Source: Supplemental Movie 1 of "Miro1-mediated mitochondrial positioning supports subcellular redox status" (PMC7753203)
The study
The authors ask how the position of mitochondria in a cell relates to local hydrogen peroxide (H2O2). They use mouse embryonic fibroblasts (MEFs) with or without Miro1, an outer-membrane protein that helps couple mitochondria to microtubule motors.

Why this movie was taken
To follow H2O2 in live cells given 1 µM rotenone, a mitochondrial complex 1 inhibitor used to raise mitochondrial ROS. Three panels, left to right: Miro1 +/+, Miro1 -/-, and Miro1 -/- re-expressing Myc-Miro1. Cells express HyPer7, an H2O2 biosensor present in cytosol and nucleus. Pseudocolour appears to show the HyPer7 ratio (emission at 470 nm excitation divided by that at 395 nm); a higher ratio means a more oxidised probe. No colour key is visible; blue appears low and red to white high. Mitochondria are not shown. Widefield imaging, 40x objective, one image per minute; printed clock 0 to 61 min. 'Rot' is absent from the first frame and present in the last; the exact time of addition is unsure. No scale bar.

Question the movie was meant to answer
Does the HyPer7 signal change after rotenone, where and when in the cell, and does this differ between the three cell lines?

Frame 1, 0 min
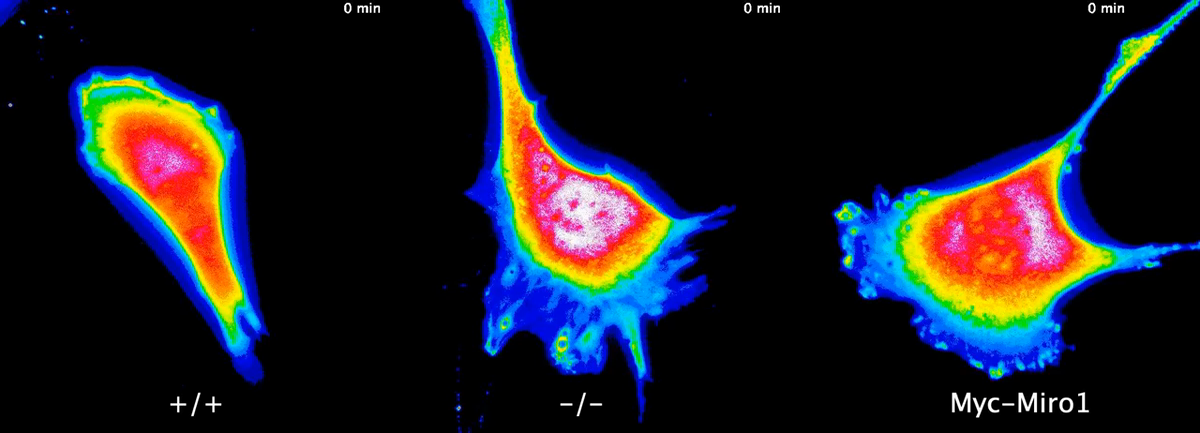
Mitochondria in these fibroblasts leak electrons to oxygen, making superoxide that dismutases convert to H2O2. Peroxiredoxins and other scavengers keep H2O2 from travelling far, so where mitochondria sit could decide which parts of the cell are oxidised. Miro1 couples mitochondria to kinesin and dynein through adaptors, and in other work its loss leaves mitochondria crowded around the nucleus. HyPer7 reports the balance between oxidation by H2O2 and reduction, mainly by thioredoxin. Rotenone will block complex I and back electrons up upstream, testing whether the added H2O2 reaches the periphery equally with and without Miro1.

Before any rotenone label, all three cells are spread and polarised, with HyPer7 signal highest in the cell body and falling toward the margins. The Miro1 -/- cell has the most intense centre and low thin protrusions, as perinuclear mitochondria would predict, but one cell cannot establish that. The +/+ cell carries a raised band along its broad front, probably a ruffle, and the rescued cell has small spots along its edge. Because the signal tracks cell thickness so closely, part of this gradient may be optical rather than redox, so each cell's change from this baseline is the safer measure.

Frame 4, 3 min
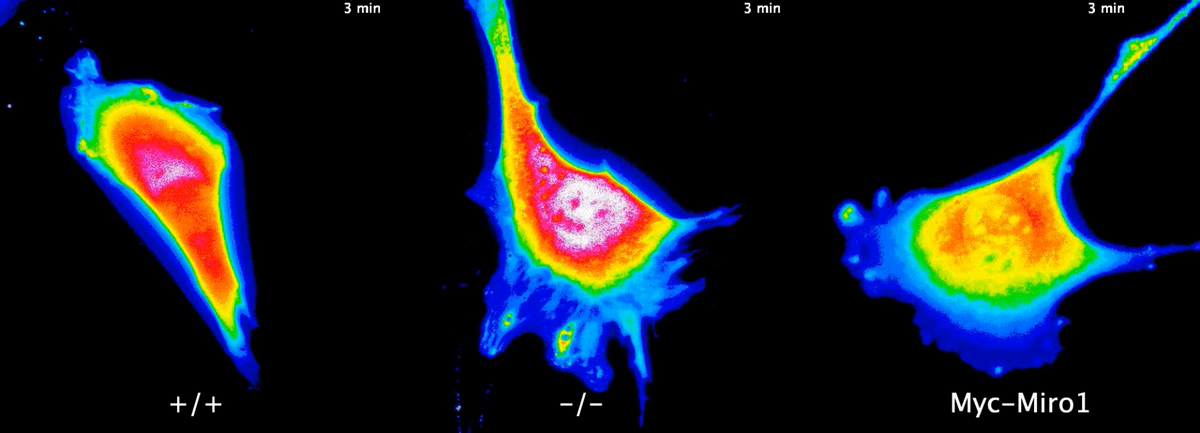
The three cells diverge before any rotenone label appears, so this is still baseline behaviour. In the Myc-Miro1 cell, HyPer7 signal slips a little in the first minute, then falls steeply over the next two through cytosol, nucleus and the broad margin, while the varicosity on its long process changes little. Thioredoxin-driven reduction could lower the probe across the cell body, but no trigger is evident. A focus shift is more likely, because edge spots and nuclear detail soften step by step with the fall, and it would make this cell a shifting baseline for judging the drug response.

The +/+ cell's front confirms the ruffle: the raised band gathers into a thick fold within a minute, then breaks into small patches as a narrow lobe pushes out from one corner, probably through branched actin assembly. HyPer7 signal rises and fades with the fold, fitting membrane thickness better than a lasting oxidised zone, though brief local H2O2 remains possible. Its central signal steps up slightly at 2 min and mostly stays there, so this cell too drifts before the drug is marked; the whole Miro1 -/- cell stays nearly steady.

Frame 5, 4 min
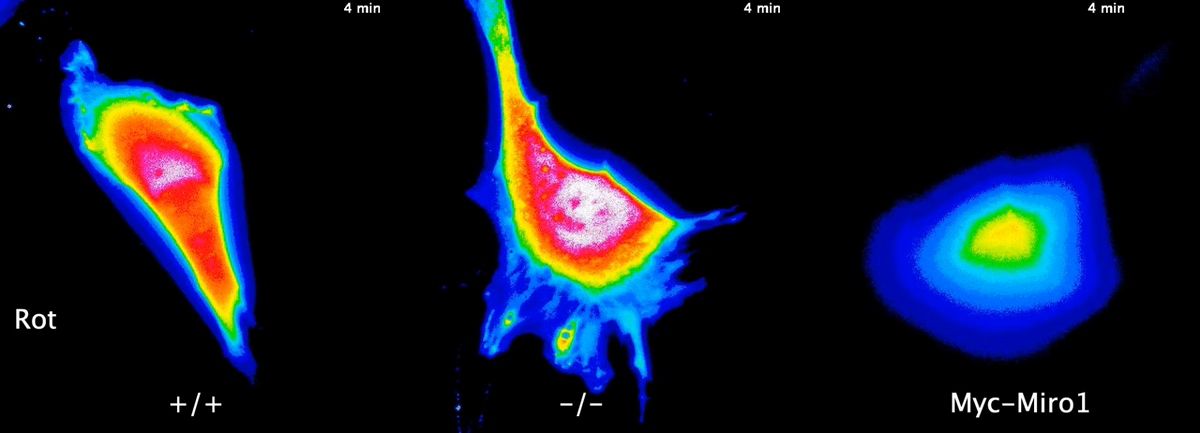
Rotenone is now marked as present, but neither cell that stays in focus shows an early oxidation burst. In the Miro1 -/- cell, HyPer7 signal in the nucleus, perinuclear cytosol and protrusions is essentially unchanged, and the +/+ cell keeps its bright centre while its front corner lobe continues its slow remodelling. Rotenone crosses membranes readily and blocks electron transfer from complex I to ubiquinone. Any extra superoxide must still be converted to H2O2 and escape matrix peroxiredoxin 3 before it can oxidise cytosolic HyPer7, so a lag is plausible.

The Myc-Miro1 cell has probably not retracted or become reduced: its nuclear detail, margin and long process blur away together within a minute, as defocus during drug addition would cause. This strengthens the suspicion of a focus shift behind its earlier decline, without proving it. A pure ratio should largely resist such blur, so the displayed gradients probably carry fluorescence intensity too.

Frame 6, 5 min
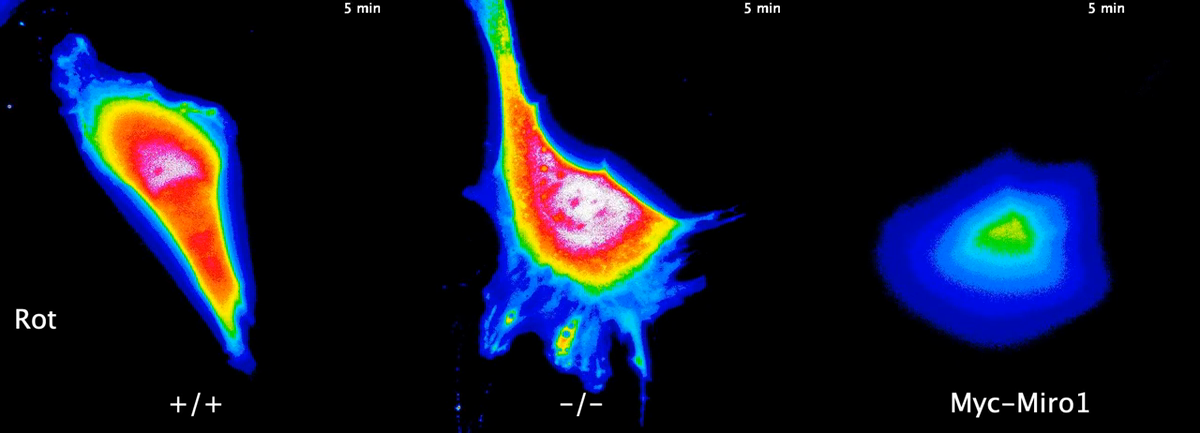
One minute further into rotenone, the two sharply focused cells still hold their HyPer7 balance: the nucleus and perinuclear cytosol of the +/+ and Miro1 -/- cells are nearly unchanged, and neither margin has become clearly more oxidised. Any extra mitochondrial H2O2 is therefore either still small or being matched by peroxiredoxins and by thioredoxin-driven reduction of the probe. This fits a lag but does not show that complex I is already blocked.

The +/+ cell keeps moving, pushing its front corner lobe further out while its narrow rear tip draws in slightly. Actin assembly and contraction evidently still have enough ATP, which glycolysis could supply in cultured fibroblasts even if respiration were falling. The lobe's HyPer7 signal stays low, as expected for a thin protrusion.

The Myc-Miro1 cell dims further at its centre but remains blurred, so continuing defocus explains this better than reduction of the probe, and its rotenone response cannot yet be judged.

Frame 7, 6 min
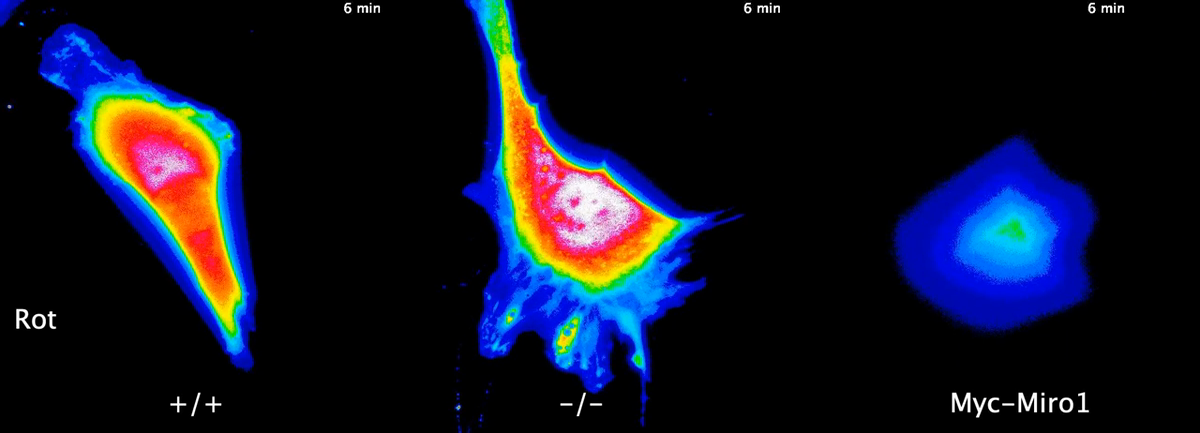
Two to three minutes after rotenone was first marked, neither in-focus cell shows a clear rise in cytosolic or nuclear H2O2. HyPer7 signal in the Miro1 -/- nucleus and perinuclear cytosol is level or marginally higher, while the +/+ centre slips slightly. These opposite shifts are too small to call a genotype difference, so peroxiredoxins and thioredoxin-driven reduction probably still keep pace with any added mitochondrial H2O2.

The +/+ cell advances its front lobe again, and the lobe is now longer and broader, with a faintly textured interior. Continued actin assembly probably drives this, and because the lobe was growing before the label appeared, rotenone need not be its cause. Its low HyPer7 signal gives no hint of an oxidised leading edge.

The Myc-Miro1 cell loses more central signal, and its blurred outline narrows and notches along one side. Worsening defocus probably accounts for most of this, though some real contraction of the margin could be hidden within it.

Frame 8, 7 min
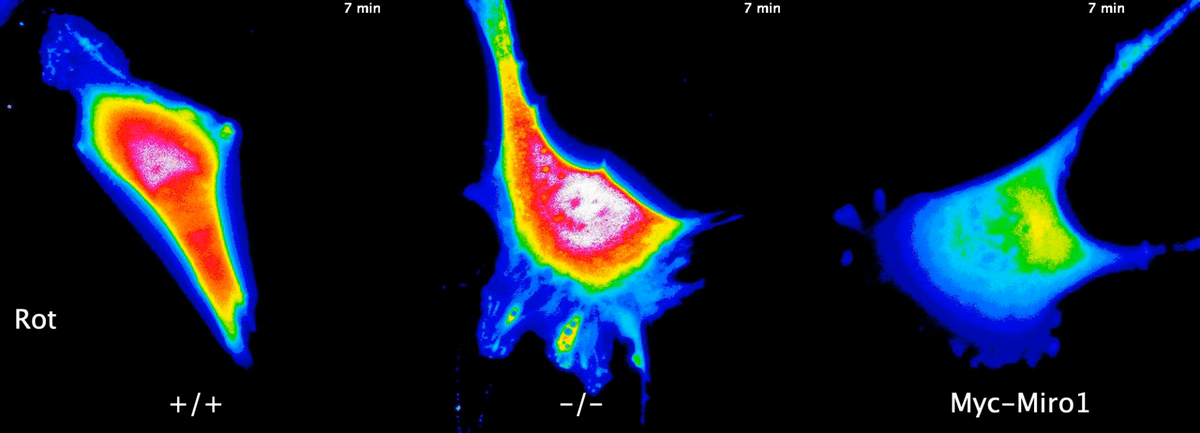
The Myc-Miro1 cell has not rapidly oxidised. It is coming back into focus, and its long process with the varicosity, its side process and its scalloped broad margin all reappear within one minute, too fast for regrowth. This confirms that defocus hid its structure, and the margin contraction I left open at 6 min now looks unlikely. HyPer7 signal is highest in a band of cytoplasm beside the concave edge, where it also peaked at the start. Small low-signal gaps lie in the neighbouring, dimmer region; they could be nucleoli excluding the probe, which would place the nucleus there. The cell is still softer and much dimmer than at the start, so the rise in signal can't be credited to rotenone and focus recovery is probably incomplete.

The +/+ and Miro1 -/- cells still show no clear increase in nuclear or cytosolic oxidation, so the lag continues. The +/+ front lobe stays extended but now carries a thin oblique ridge, probably a membrane fold or actin-rich rib; local thickness explains its stronger signal better than a narrow strip of H2O2.

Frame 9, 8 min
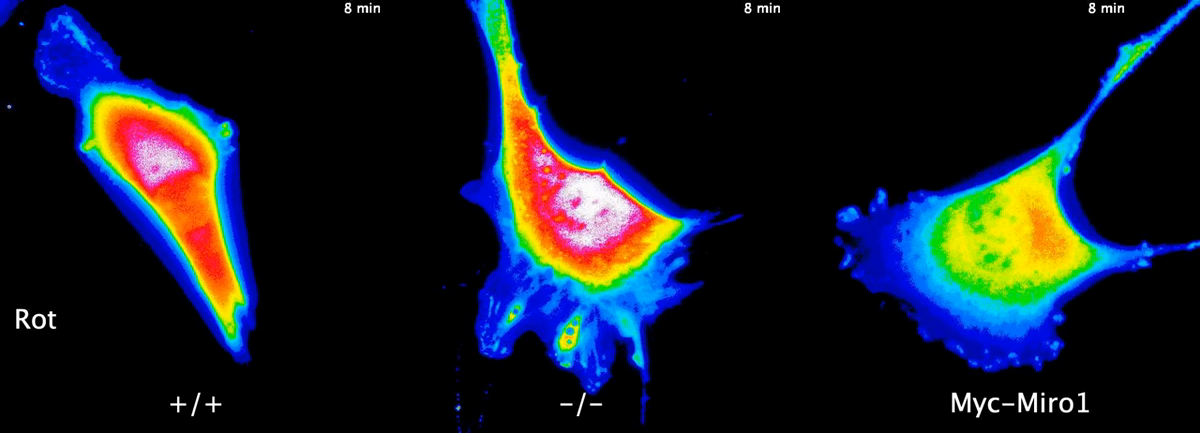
The Myc-Miro1 cell's HyPer7 signal climbs again through its centre, broad margin and long process, but H2O2 is probably not the main cause. The bright spots along its scalloped edge, present before rotenone, sharpen again in the same minute, so focus was still recovering. Some real oxidation could be hidden in the rise. The low-signal gaps lie within a rounded, otherwise fairly even region, so they are probably nucleoli excluding the probe, and the strongest signal beside the concave edge is probably thick perinuclear cytoplasm.

The Miro1 -/- nucleus is level, so its scavenging and probe reduction probably still match any added H2O2. The +/+ cell now gives the first hint of change: its most intense central zone widens within the minute. Early mitochondrial H2O2 outpacing reduction would fit, but this centre also wandered before the label, so one step is weak evidence. The +/+ front lobe stays thin and its oblique ridge breaks up, which favours a transient membrane fold over a stable actin rib.

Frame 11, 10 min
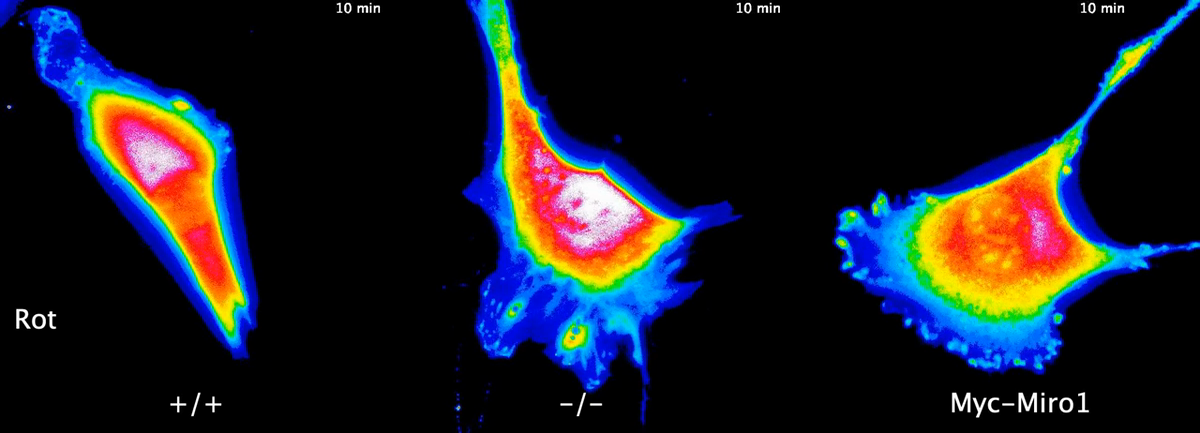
The +/+ cell now shows the clearest candidate rotenone response: six minutes after the label appeared, HyPer7 signal in its central cytoplasm has risen over several consecutive minutes to above its pre-label range, and the most intense zone has widened. Mitochondrial H2O2 outpacing peroxiredoxins and probe reduction would do this. The cell body is also narrowing, which would thicken it, so a shape change could contribute.

The Myc-Miro1 cell's HyPer7 signal keeps climbing, more steeply in the second minute, through nucleus, cytosol, broad margin, long process and edge spots together. The nuclear outline and edge spots sharpen in step with the rise and its signal is still below the 0 min level, so recovering focus probably explains it. An oval outline now encloses the low-signal spots, supporting a nucleus with nucleoli; the strongest signal lies outside it, in perinuclear cytoplasm beside the concave edge.

The Miro1 -/- nucleus stays nearly level, although slightly more of it reaches the display ceiling. Both in-focus cells still remodel their edges: the +/+ front lobe narrows while a small raised knob persists on its front, probably a ruffle or bleb, and the Miro1 -/- cell spreads a thin sheet along a side spike, probably by actin assembly. That sheet's low signal gives no sign of local H2O2.

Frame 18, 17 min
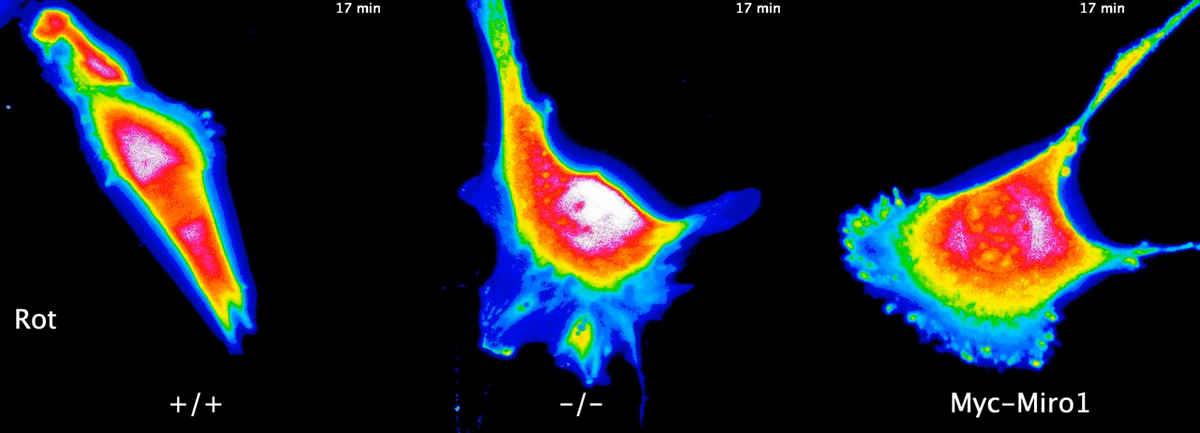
The Myc-Miro1 cell has mainly recovered its starting state. HyPer7 signal climbs until about 12 min, then rises only slowly, and the high patch across the nucleus from the first reappears where it lay at 0 min. By 17 min its nucleus and both perinuclear patches are near their starting levels, as returning focus would produce, but its scalloped left margin exceeds its start, which edge thickening or some local oxidation could explain.

The +/+ cell folds or contracts its front lobe. Strong signal starts at the lobe's base at 11 min, spreads outward, then condenses into two sharp-edged patches as the lobe narrows. Its central signal peaks at 12 min, dips by 15 min as the lobe fills, and partly recovers. Cytoplasm or membrane gathering in the lobe explains this better than H2O2 diffusing from the cell body, though local oxidation isn't excluded. Its rear cytoplasm rises modestly while the tail has shortened.

The Miro1 -/- cell begins to split into two behaviours: its nucleus strengthens until about 14 min, while cytoplasm at the base of its long process weakens. Its side spike, now a broad thin lobe, stays low, so actin-driven spreading evidently continues thirteen minutes into the label.

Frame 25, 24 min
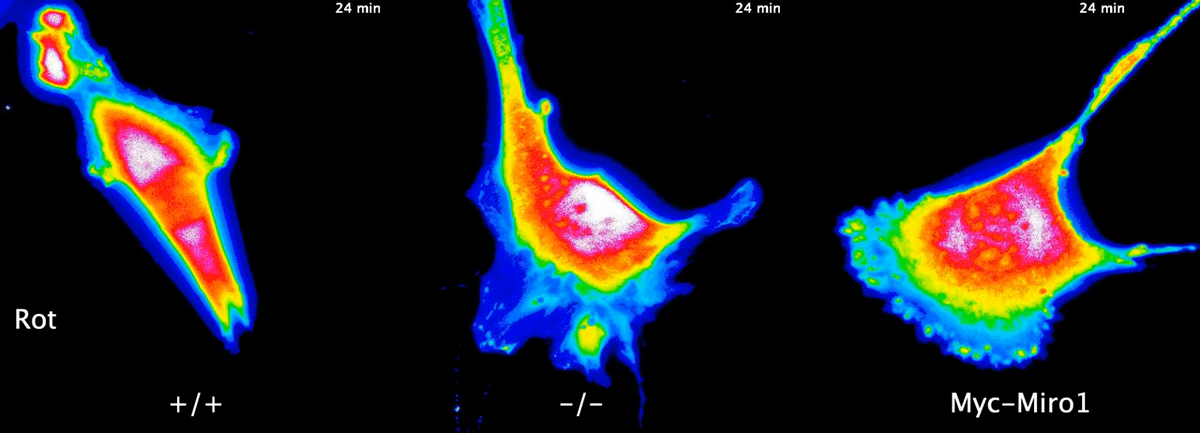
The +/+ cell keeps refolding its edge while its central HyPer7 signal recovers from the dip at 15 min to about its 12 min peak and its rear cytoplasm rises more clearly. Slow oxidation would fit the rear rise, but the shortening tail could thicken that cytoplasm. Its inner lobe patch intensifies until about 19 min, shrinks by 20 min as a strip builds along the lobe's opposite side, and by 22 min that strip is the strongest and only a weak remnant marks the old patch. On one flank, a thin sheet spreads, gains a raised rim and condenses into a knob by 24 min; a smaller fold appears on the other flank from 23 min. This extrude-then-fold sequence looks like actin-driven ruffling and strengthens the thickness explanation, although brief local oxidation could accompany it.

The Myc-Miro1 cell's HyPer7 signal rises through its nucleus and along both processes, and its nucleus and one perinuclear patch now pass their 0 min levels. Focus recovery alone explains this less well, so slow oxidation becomes more plausible. Its left margin also brightens as the scallops smooth.

The Miro1 -/- nucleus slips back slightly and the cytoplasm beside it keeps weakening, so its earlier rise has not been sustained. Its side lobe narrows and stays low, while a small knob, perhaps a bleb, emerges beside its long process.

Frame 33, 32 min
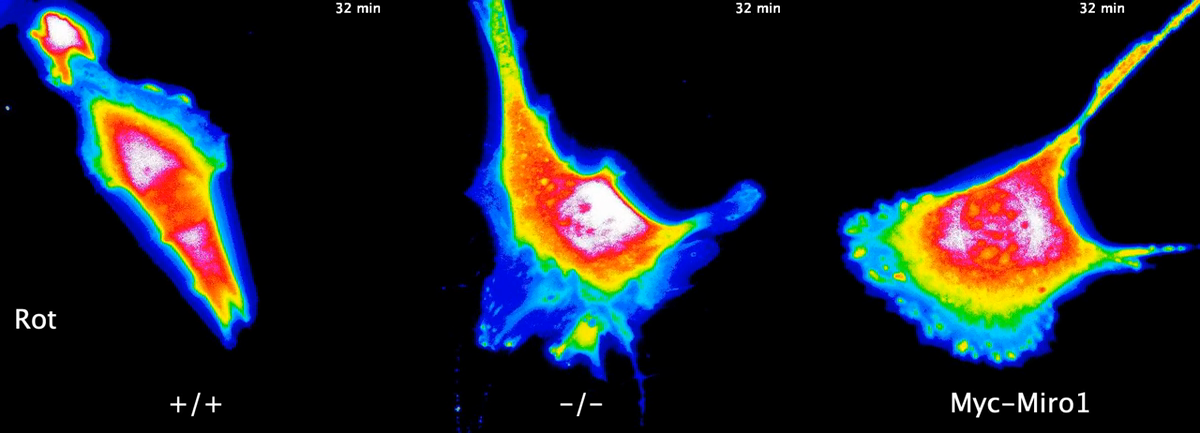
The +/+ cell keeps shuttling material through its front lobe rather than building a fixed oxidised zone. The inner patch fades from 25 min while the outer one grows, and by 27 min the strongest HyPer7 signal sits at the lobe's tip, trailing a shrinking tail. H2O2 spreading from the cell body should not empty the nearer patch first, so moving folds or cytoplasm explain this better. The flank knob flattens into a thin sheet by about 27 min, and new raised spots form on its edge by 31 min, the earlier fold cycle in reverse and then restarting. The centre stays level while the rear cytoplasm rises a little more.

The Miro1 -/- nuclear signal recovers and its most intense zone expands around the nucleolus-like spots, while the cytoplasm at the base of the long process goes on weakening. The side lobe stays low, and the knob beside the long process vanishes by 27 min, as a bleb or small ruffle would.

The Myc-Miro1 cell's nucleus and perinuclear patches rise slightly more and now stand above their 0 min levels, consistent with slow oxidation. Its broad margin does not follow, but both processes do, so the gain is not confined to the cell centre; gathering cytoplasm could add to it there.

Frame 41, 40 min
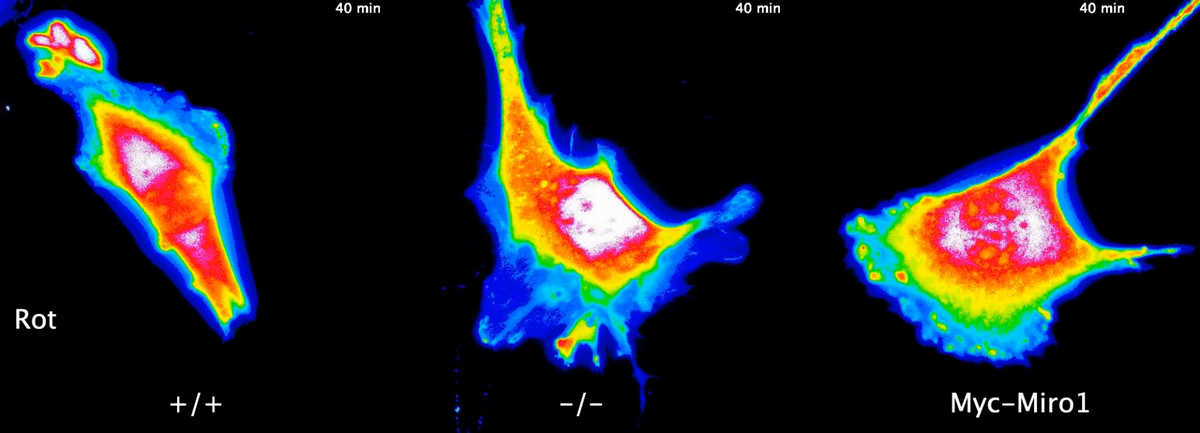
The Miro1 -/- cell's nuclear HyPer7 signal creeps up over eight minutes, so the top-level zone widens and the nucleolus-like spots shrink or fill in. H2O2 from mitochondria crowded near the nucleus could outpace probe reduction here, but mitochondria are not visible, the neighbouring cytoplasm toward the long process still weakens, and nuclear thickening could contribute. The signal is at the display ceiling, so the size of the rise can't be read. Its periphery doesn't follow uniformly: a thin sheet beside the side lobe rounds out between about 36 and 39 min and stays low, while one small tip on the fringed margin strengthens from 33 min and persists. That tip could be a thick fold or local oxidation.

The +/+ front-lobe patch splits by 35 min and separates further, as refolding would do. Its centre holds, and its rear patch peaks around 36 min, then shrinks slightly. The Myc-Miro1 cell's perinuclear signal rises more slowly, its margin spots regroup, and both processes strengthen further. The cells differ in where they gain signal, but single cells cannot make this a genotype effect.

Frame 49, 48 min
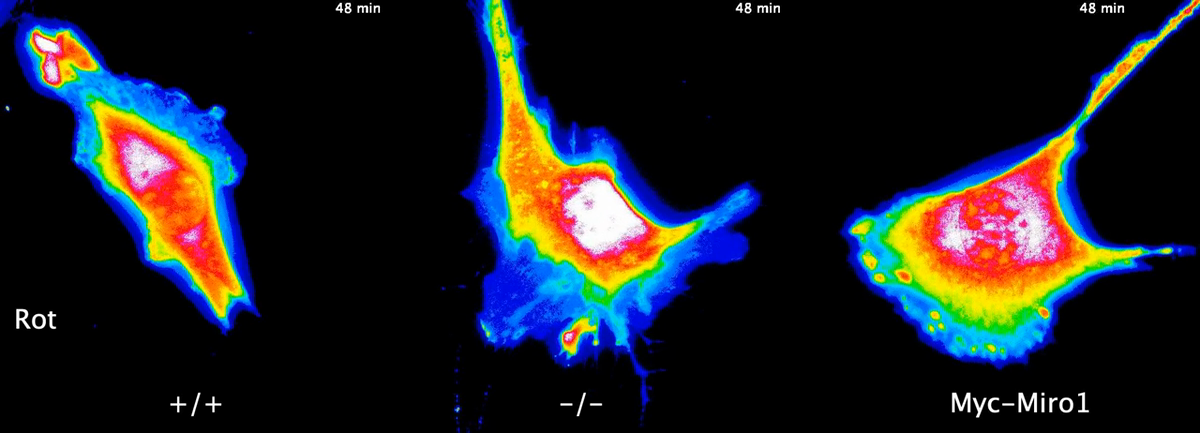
The slow rise in HyPer7 signal has largely stalled, so by 48 min any added H2O2 may be near balance with scavenging and probe reduction. The Miro1 -/- nuclear region shows no clear further expansion of its highest signal, although the display ceiling could hide a small rise. The Myc-Miro1 perinuclear signal stays nearly level. The +/+ centre slips slightly while its rear patch shrinks by about half, the first sign that its cell-body signal is turning down.

The edges remain active. In the +/+ front lobe, the patch on one side fades by 43 min as another builds opposite, then lengthens toward the tip patch. On the flank, a raised rim condenses into a knob by 47 min and flattens within a minute, too fast and local to suggest lasting oxidation.

The Miro1 -/- cell's strong edge tip condenses to a compact spot and intensifies sharply between about 44 and 48 min as the surrounding margin draws in. Material gathering into a fold explains signal that concentrates as its area contracts better than spreading H2O2 does. The Myc-Miro1 cell smooths part of its margin, leaving fewer, more separate spots.

